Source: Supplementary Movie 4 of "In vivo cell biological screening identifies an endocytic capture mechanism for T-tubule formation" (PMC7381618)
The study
The authors use live imaging, electron microscopy, mutants and protein overexpression in zebrafish embryos to ask how the T-tubule system of skeletal muscle forms. T-tubules are surface-connected membrane tubules that carry action potentials into the muscle fibre.

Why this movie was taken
It is part of the work on how the contractile apparatus relates to T-tubules during development. It is a confocal timelapse, a single panel, lateral view of a living, anaesthetised double transgenic embryo; no mutation or treatment is mentioned. Green is EGFP-CaaX, a general membrane marker that labels the sarcolemma (muscle plasma membrane) and T-tubules. Magenta is Lifeact-mKate2, which labels F-actin, including the sarcomeric actin of myofibrils. Neither marker is described as restricted to muscle in the movie legend. The printed clock, in hours post fertilisation (hpf), runs from 24:00 to 47:25. Frame interval and scale are not stated. Blue arrows, where present, were added by the authors.

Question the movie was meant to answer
How are T-tubules and actin-containing myofibrils arranged relative to each other, in space and time, as muscle fibres develop?

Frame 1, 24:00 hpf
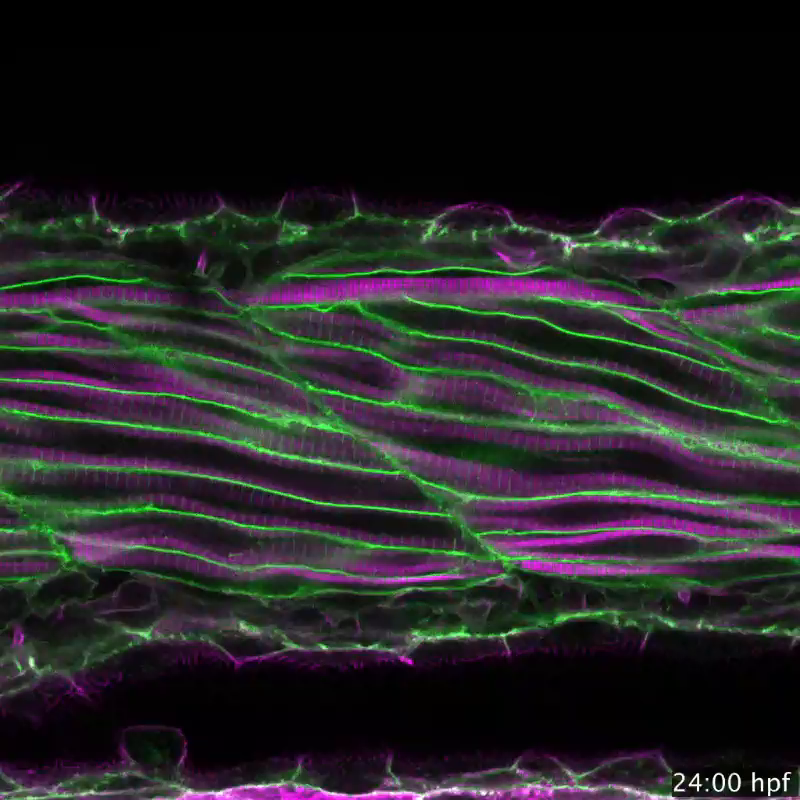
Each skeletal muscle fibre in this embryo's trunk is a long, multinucleate cell anchored at both ends to the myosepta, the oblique boundaries between muscle segments. Contraction depends on two systems meeting inside it: myofibrils, whose actin and myosin form repeating sarcomeres, and T-tubules, extensions of the sarcolemma that carry the action potential inward to trigger calcium release from the sarcoplasmic reticulum. In zebrafish, electron microscopy places early tubules at the Z-disks of newly formed myofibrils [PMC3904128]. The movie asks how this register arises: whether tubules grow along existing myofibrils, and whether the two fill the fibre together.

At 24 hpf, the fibres already span their segments, with EGFP-CaaX outlining the sarcolemma. Lifeact-mKate2 shows myofibrils as long bands along the fibre edges, leaving a core poor in F-actin, probably occupied by nuclei and unfilled cytoplasm. T-tubule formation has begun: in many bands, short EGFP-CaaX lines run inward from the sarcolemma at a regular, sarcomere-like spacing and largely stop where actin stops. In the most ventral fibres, bright actin bands carry few clear lines, a hint that myofibrils can come first, though one time point cannot prove it. One fibre boundary near the posterior myoseptum is ragged, enclosing small rounded membrane profiles.

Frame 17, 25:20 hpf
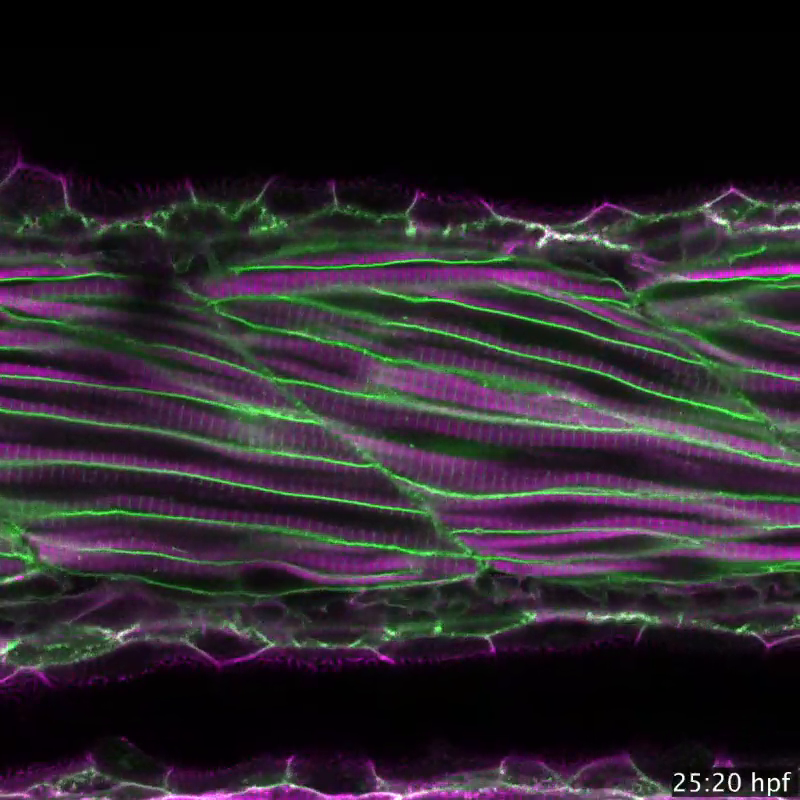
The fibres are consolidating the peripheral arrangement rather than filling in: after 80 minutes, most still carry their Lifeact-rich myofibril bands along the sarcolemma and keep a core poor in F-actin. The fine EGFP-CaaX lines remain at sarcomere-like spacing within those bands, look more regular in several fibres, and still largely fade at the inner edge of the actin. No clear set of tubules crosses an empty core ahead of the myofibrils. Persistence of this match supports the idea that tubule extension and myofibril position are linked, although both were present in many bands at the start, so their order is still unresolved.

The ragged boundary near the posterior myoseptum is settling: its rounded membrane profiles are lost within the first hour and a more continuous sarcolemma replaces them, beside myofibrils that stay in place. Membrane folds or a wedged cell process resolving would do this, as would a shift of the section. Other boundaries have also become smoother and less wavy while staying anchored at the myosepta, probably because the growing trunk is drawing the fibres taut, though relaxation after mounting could do the same. Some bands look broader, but the section has shifted, so this is not yet secure evidence of myofibril addition.

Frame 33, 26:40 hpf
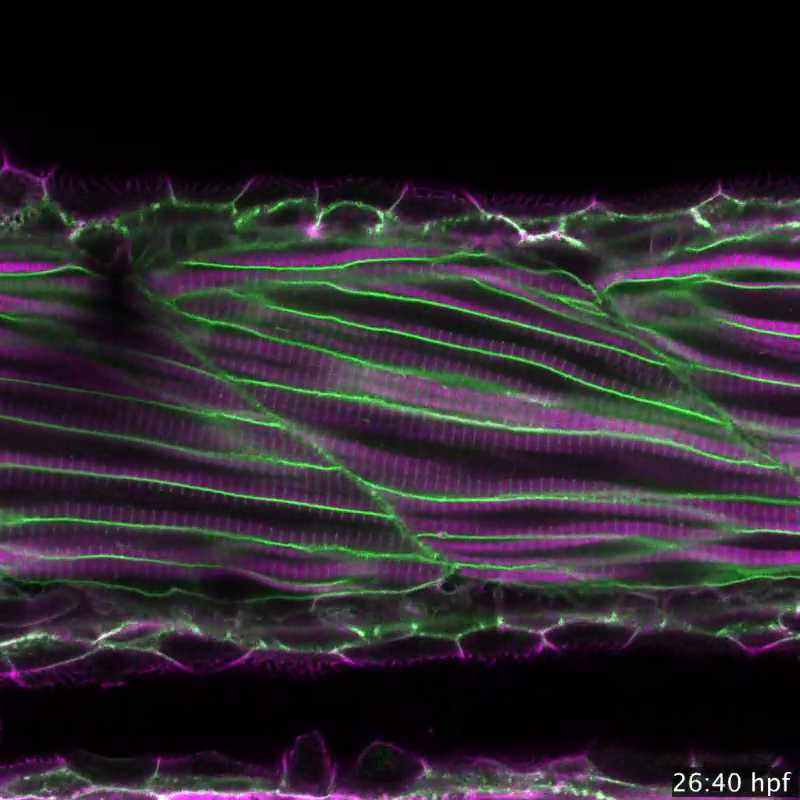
The fibres are maintaining and sharpening their peripheral tubule array rather than invading the core. In the fibres flanking the central myoseptum, the fine EGFP-CaaX lines now stand out more clearly as a periodic series across each Lifeact-rich band, and they still end near the band's inner edge. The dark cores persist, with neither tubules nor clear myofibrils crossing them. Such stability over 80 minutes suggests that tubules already in place are held at regular sites, probably by attachment at the Z-line, and that deeper extension waits for myofibrils to be added inward. Even in the ventral fibres, where bright actin bands showed few lines at 24:00 hpf, faint regular lines are now appearing, as expected if tubules are added to existing myofibrils. Better focus or weaker Lifeact signal could also make lines clearer; Lifeact is dimmed near the dorsal end of this myoseptum by a shadow, probably from an overlying pigment cell.

Both myosepta moved together with almost no change in the distance between them, so this is mainly whole-trunk displacement, giving little support to my earlier suggestion that growth was stretching the fibres.

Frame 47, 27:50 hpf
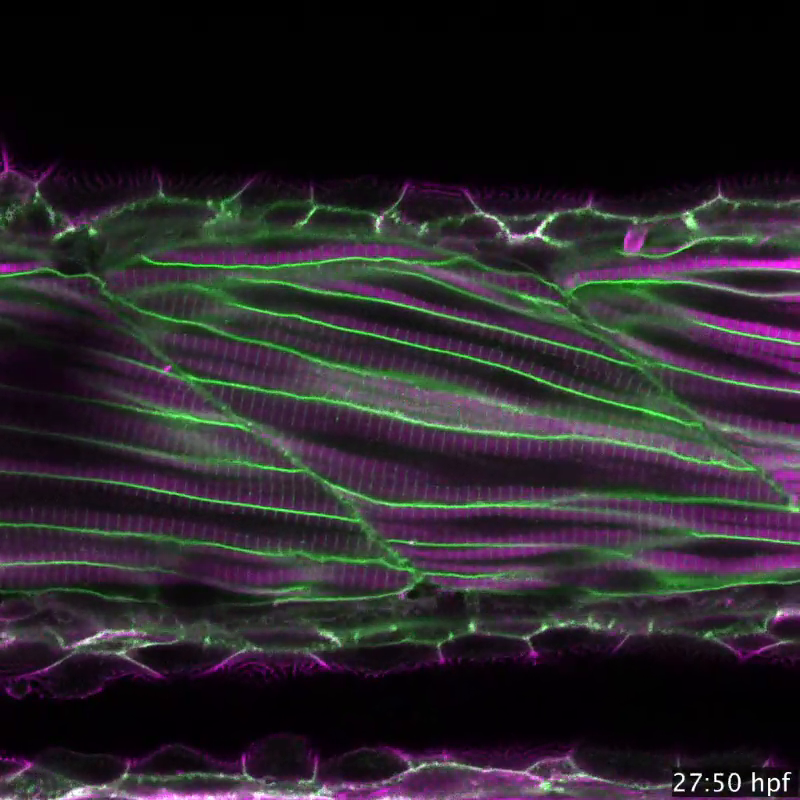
The fibres are still elaborating the peripheral tubule array, and its membrane is becoming easier to follow. Near the posterior myoseptum, away from the pigment-cell shadow, EGFP-CaaX lines form more continuous rows across the Lifeact-rich bands at a constant spacing. Shading therefore cannot be the main reason they look clearer here, although a general fall in Lifeact signal or better focus could contribute. Growing tubules probably recruit membrane while Z-line attachments hold their spacing, but individual tubules cannot be followed well enough to show lengthening.

The lines still end where actin ends, and most wide cores remain empty of both. Where the fibres taper toward the myoseptum, the bands from opposite sides come close together and tubules span more of the fibre's width, as expected if myofibril position sets how deep tubules reach.

The shadow has moved off the myoseptum and spread over the fibres anterior to it, probably as a pigment cell migrates, so their dimming is not evidence of actin loss. The myosepta again shifted together, steadily, with little change in fibre length.

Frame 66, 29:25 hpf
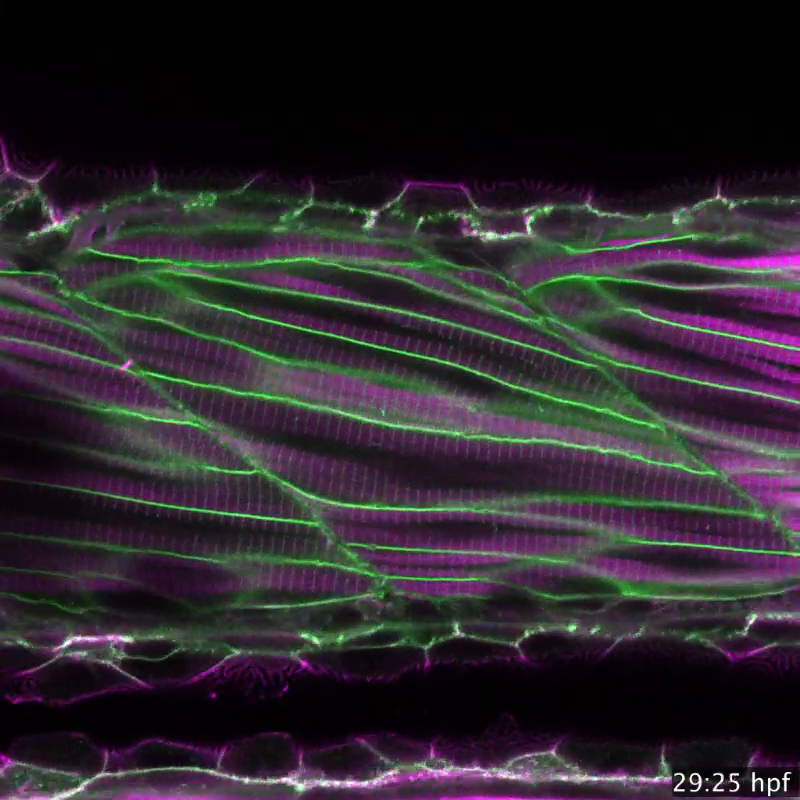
One fibre is closing part of its central gap, with myofibrils and tubules arriving together. In the broad fibre in the ventral half of the central segment, the core toward the posterior myoseptum gains Lifeact and a full-width series of fine EGFP-CaaX lines between about 28:00 and 29:00 hpf, while the core further anterior keeps little of either. Both signals rise in the same hour, and no tubule array clearly precedes the actin. That fits tubules extending along Z-lines as myofibrils are added inward, though the two could also advance together under a common cue. The infilling is provisional: a rounded fibre-end profile came into view beside the dorsal part of the same myoseptum, so the section has shifted and may now graze more peripheral myofibrils.

Most other fibres keep cores poor in both markers, so any infilling is uneven. Anterior to the central myoseptum, the dorsal fibres have regained signal and their regular membrane lines as the shadow moved off, confirming that their myofibrils were intact. The myosepta again moved together without measurable fibre lengthening.

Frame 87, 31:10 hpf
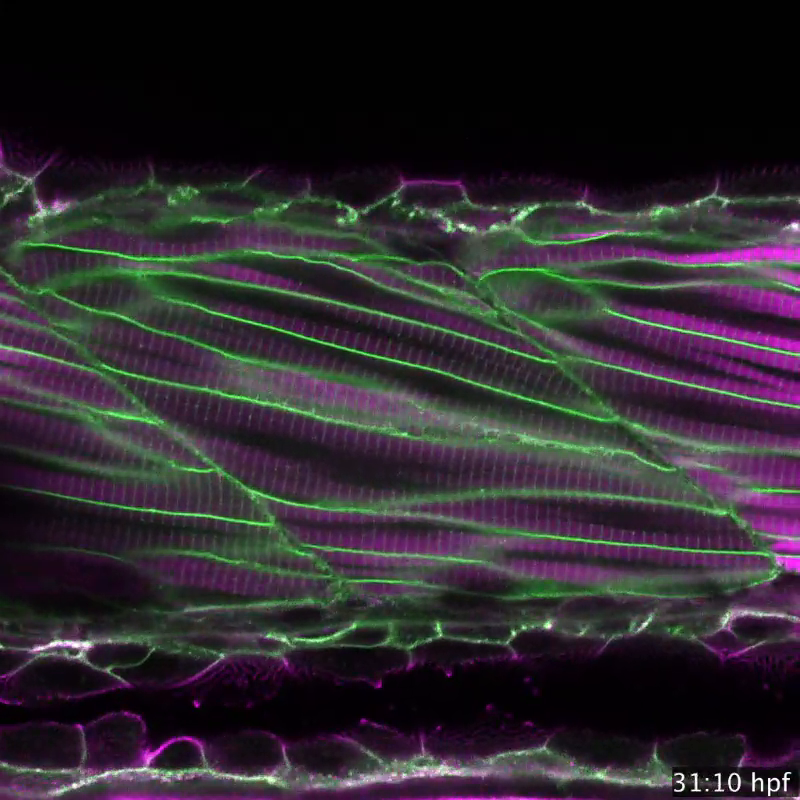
Most fibres are maintaining the tubule-myofibril arrangement, while one stretch of sarcolemma is being remodelled. In the broad ventral fibre of the central segment, fine EGFP-CaaX lines still cross most of the width near the posterior myoseptum, and the core remains open further anterior. In the infilled stretch Lifeact has brightened by roughly 40% since 29:25 hpf, much more than in the muscle as a whole, while the membrane lines keep about the same contrast. More myofibril material around tubules already in place would explain this, though a shift in depth could too. No tubules extend beyond the actin into the open core.

Above this fibre, its dorsal boundary changes gradually. From about 30:00 hpf, the posterior half of a smooth membrane line becomes beaded, and by 31:10 hpf it is a ragged band enclosing small rounded profiles, much as at 24:00 hpf. The nearby tubule pattern persists, which argues against fibre breakdown. A cell process or motor axon may be pushing between the fibres, or the membranes may be folding, forming vesicles or lying tangential to the section; this marker cannot distinguish them. It does not resemble tubule growth, because it lacks sarcomere spacing.

The myosepta again shift together, without measurable fibre lengthening.

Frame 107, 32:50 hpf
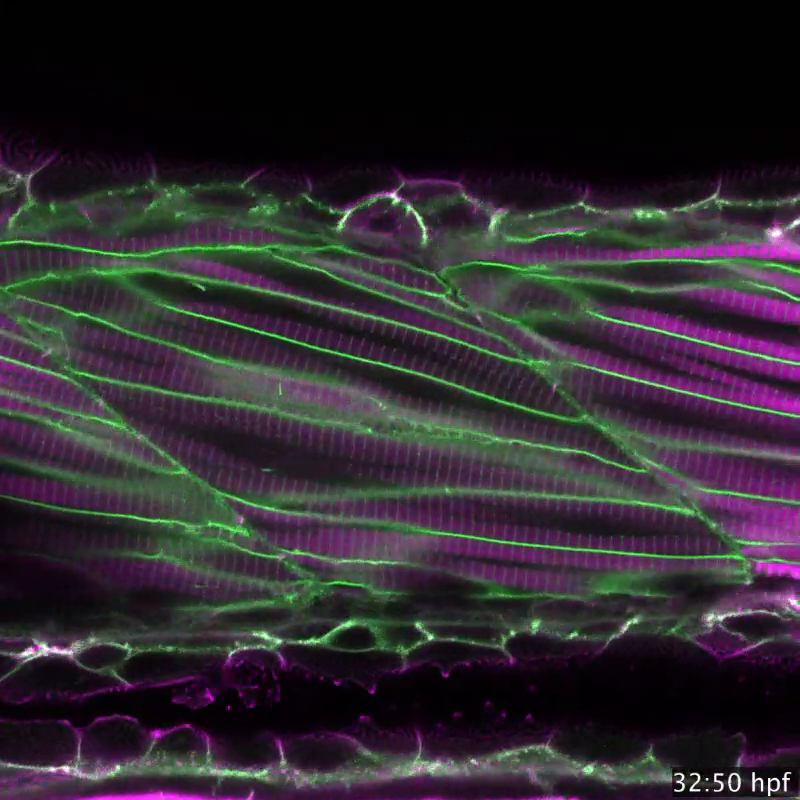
The fibres are holding their tubule-myofibril register while the disturbed stretch of sarcolemma partly repairs or clears. EGFP-CaaX lines still cover the Lifeact-rich zones and end with them. The broad ventral fibre remains crossed by both near the posterior myoseptum, with its core open further anterior, so infilling has not clearly advanced.

Dorsal to this fibre, the part of the ragged boundary nearest the posterior myoseptum becomes a smooth single line again by about 32:00 hpf, leaving the ragged band in the middle of the segment. Such reversal fits a cell process passing between fibres, or membrane folds resolving, better than lasting damage; a focal shift could contribute.

A short membrane rod appears in the ventral fibre's open core, clear by about 31:25 hpf and brighter soon after, and it persists, moving along with the tissue. It lies lengthwise, so it is not an ordinary transverse tubule; it may be an endocytic tubule or a stray longitudinal element. A few similar rods in the fibres above are visible by 32:50 hpf. These are clear membrane structures inside a fibre that lie away from the transverse pattern.

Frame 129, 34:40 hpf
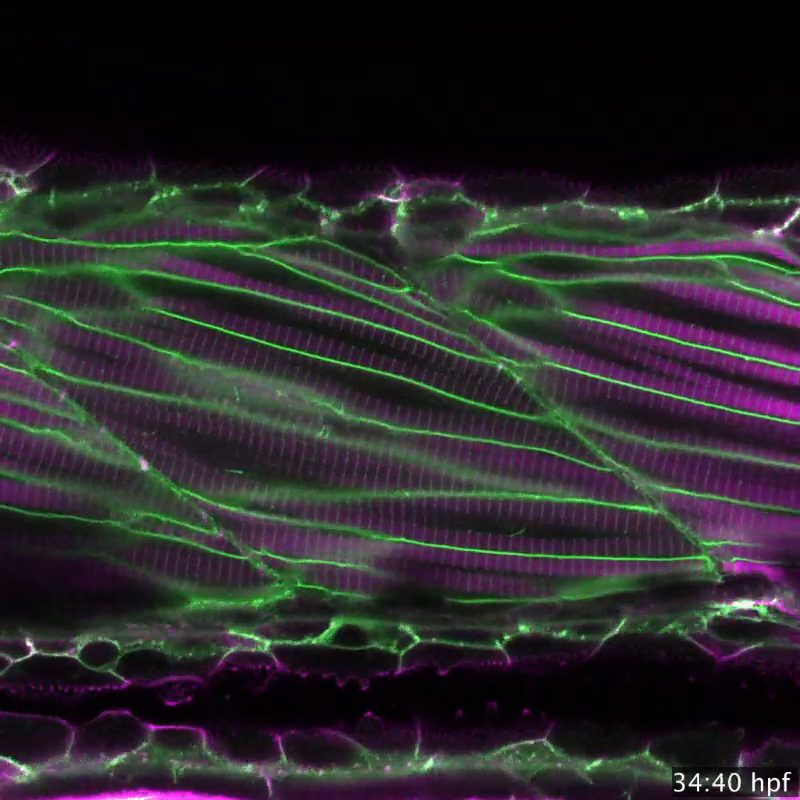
The broad ventral fibre begins to close its remaining core. The dark, actin-poor zone in its anterior half narrows from both sides between 32:50 and 34:40 hpf, and the EGFP-CaaX lines reach correspondingly deeper, ending where Lifeact fades. Myofibrils added toward the centre, with tubules extending along them, would do this; a section creeping toward the fibre's myofibril-rich surface would look similar, and a blurred membrane crossing the fibre obliquely suggests some of that. Neither marker enters the core alone. Other wide cores stay open.

The disturbed sarcolemma recovers further. Along this fibre's dorsal boundary, the smooth single line extends anteriorly into the formerly ragged stretch. Most of this happens by 33:10 hpf, and the line then persists to 34:40 hpf, leaving diffuse, patchy membrane in the anterior half and a small membrane ring. Such recovery beside an intact tubule pattern fits a passing process or resolving folds.

The lengthwise rod in this fibre's core is still present, and another, slightly curved rod shows intermittently in the core of the next fibre ventrally, becoming clear by about 34:05 hpf. So not all internal membrane follows myofibrils. These rods could be endocytic tubules or precursors, but none visibly joins the transverse array.

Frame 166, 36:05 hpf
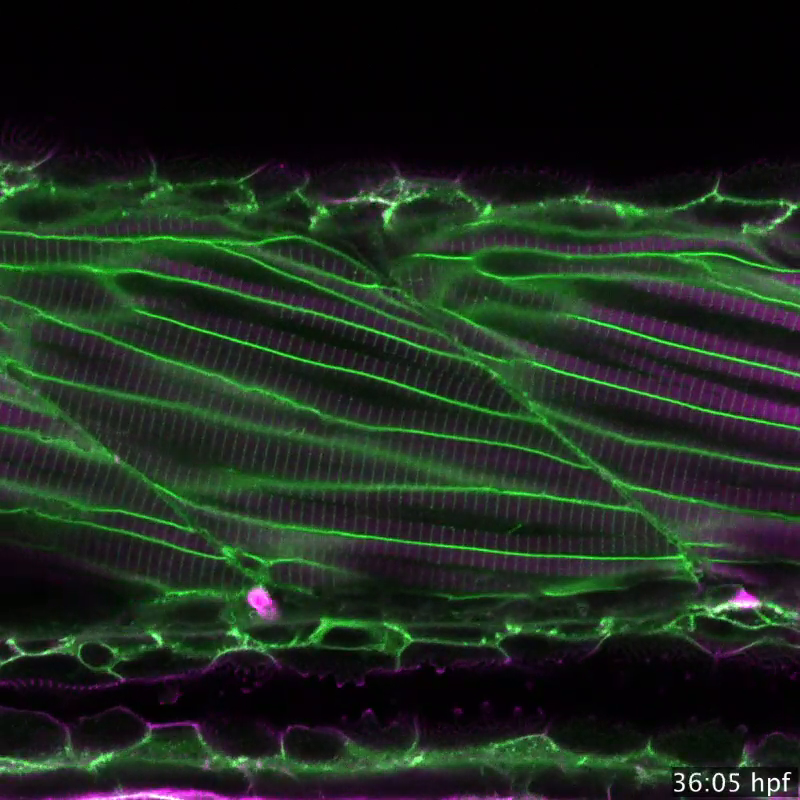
The broad ventral fibre has nearly closed its core by 36:05 hpf. The dark zone in its anterior half shrinks to a narrow remnant, and EGFP-CaaX lines now cross almost the whole width within the Lifeact-rich area, so the two again advance together; the section has shifted too, so this may partly be a more superficial view. A bright membrane dash, probably the lengthwise rod, now lies at the fibre's blurred ventral edge rather than in the core, while the curved rod in the next fibre persists.

In the fibre posterior to the central segment that the authors arrow at 35:25 hpf, slender Lifeact-rich strands run between dark slits inside the fibre. Regular EGFP-CaaX lines cross these strands, while the slits show neither marker clearly. This is strong spatial evidence that structured tubules belong to myofibrils. It is probably also how a core fills: new myofibrils appear within it, and tubules extend as Z-lines become available. The slits change little by 36:05 hpf, so neither system is shown leading.

In the central segment, the formerly ragged sarcolemma is now a nearly continuous line. At 36:05 hpf Lifeact drops abruptly by about a quarter in muscle and skin alike, with EGFP-CaaX unchanged, which points to detection rather than actin loss.

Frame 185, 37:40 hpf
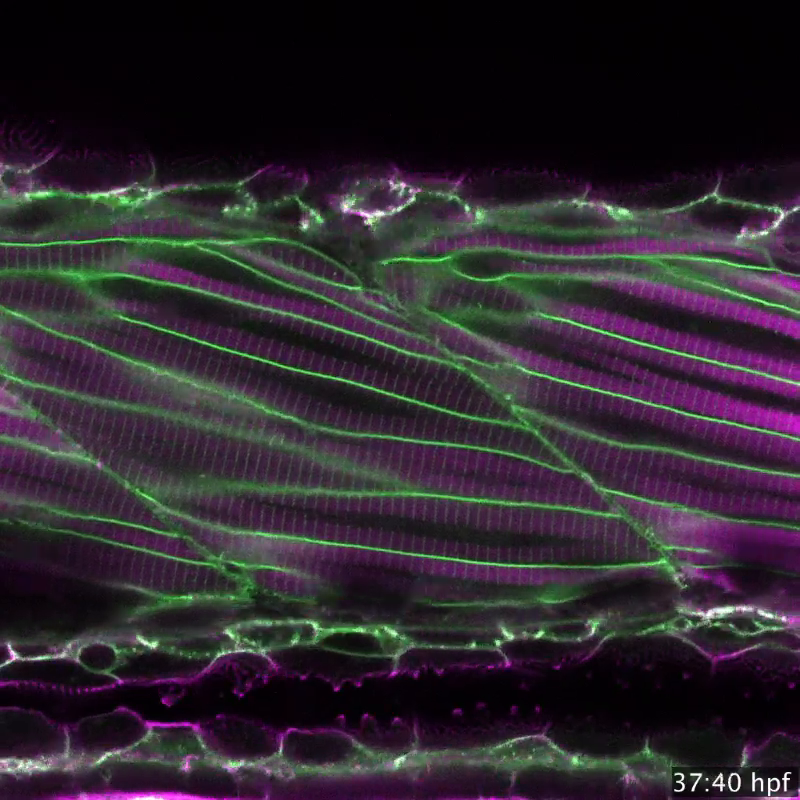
The broad ventral fibre now shows no open core: by 37:40 hpf, EGFP-CaaX lines at regular spacing cross its whole visible width within continuous Lifeact signal. Its closing took several hours, from about 33:00 hpf, and the two markers filled it together, though a section lying nearer the fibre surface may account for part of this. The next fibre ventrally, and several dorsal ones, keep a core poor in both, so filling is uneven.

The posterior fibre seems to be closing its internal slits while keeping tubules and myofibrils together. The dark gaps between its Lifeact-rich strands look thinner and more broken by 37:40 hpf, and EGFP-CaaX lines cross the strands beside them. Widening or added myofibrils, with tubules extending along their Z-lines, would produce this, although a focal shift could too. Again, no tubule array enters a gap ahead of actin.

Lifeact recovers in the very next frame after 36:05 hpf, so the drop was a momentary detection change, and the spacing of the tubule lines shows no obvious change.

The curved rod disappears by 36:20 hpf without visibly joining a transverse tubule. It may have been remodelled or left the section, so its role as a precursor remains unsupported.

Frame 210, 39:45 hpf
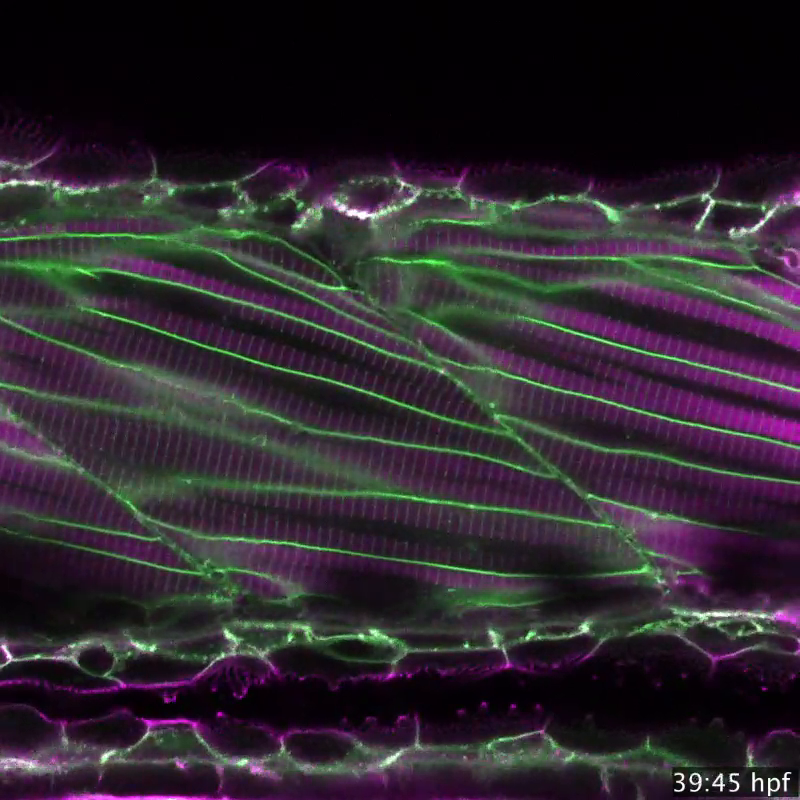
The fibres mostly hold the shared tubule-myofibril pattern, and infilling remains uneven. The broad ventral fibre stays crossed by tubules and myofibrils throughout, without its earlier core. In the posterior fibre, the fine slits near the myoseptum are less distinct, but a dark lengthwise gap persists farther posteriorly. EGFP-CaaX lines cross the Lifeact-rich strands beside it and fade where Lifeact fades. The gap therefore has not closed as my last note suggested it might, and some of the earlier narrowing may have been focal. Tubules still do not visibly precede actin, which remains consistent with Z-lines guiding them inward.

The clearer change is in a dorsal fibre just behind the same myoseptum. Its lens-shaped anterior end, bounded by sarcolemma, holds a dark core that tapers into a zone with both markers; this core shrinks after about 38:20 hpf, and by 39:25 hpf actin and regular tubule lines occupy its place. The sarcolemma below it blurs at the same time, so the section has probably moved toward the fibre's myofibril-rich surface rather than the core having filled.

Both markers dim in the ventral fibres near this myoseptum by 39:45 hpf, which suggests shading rather than selective myofibril loss.

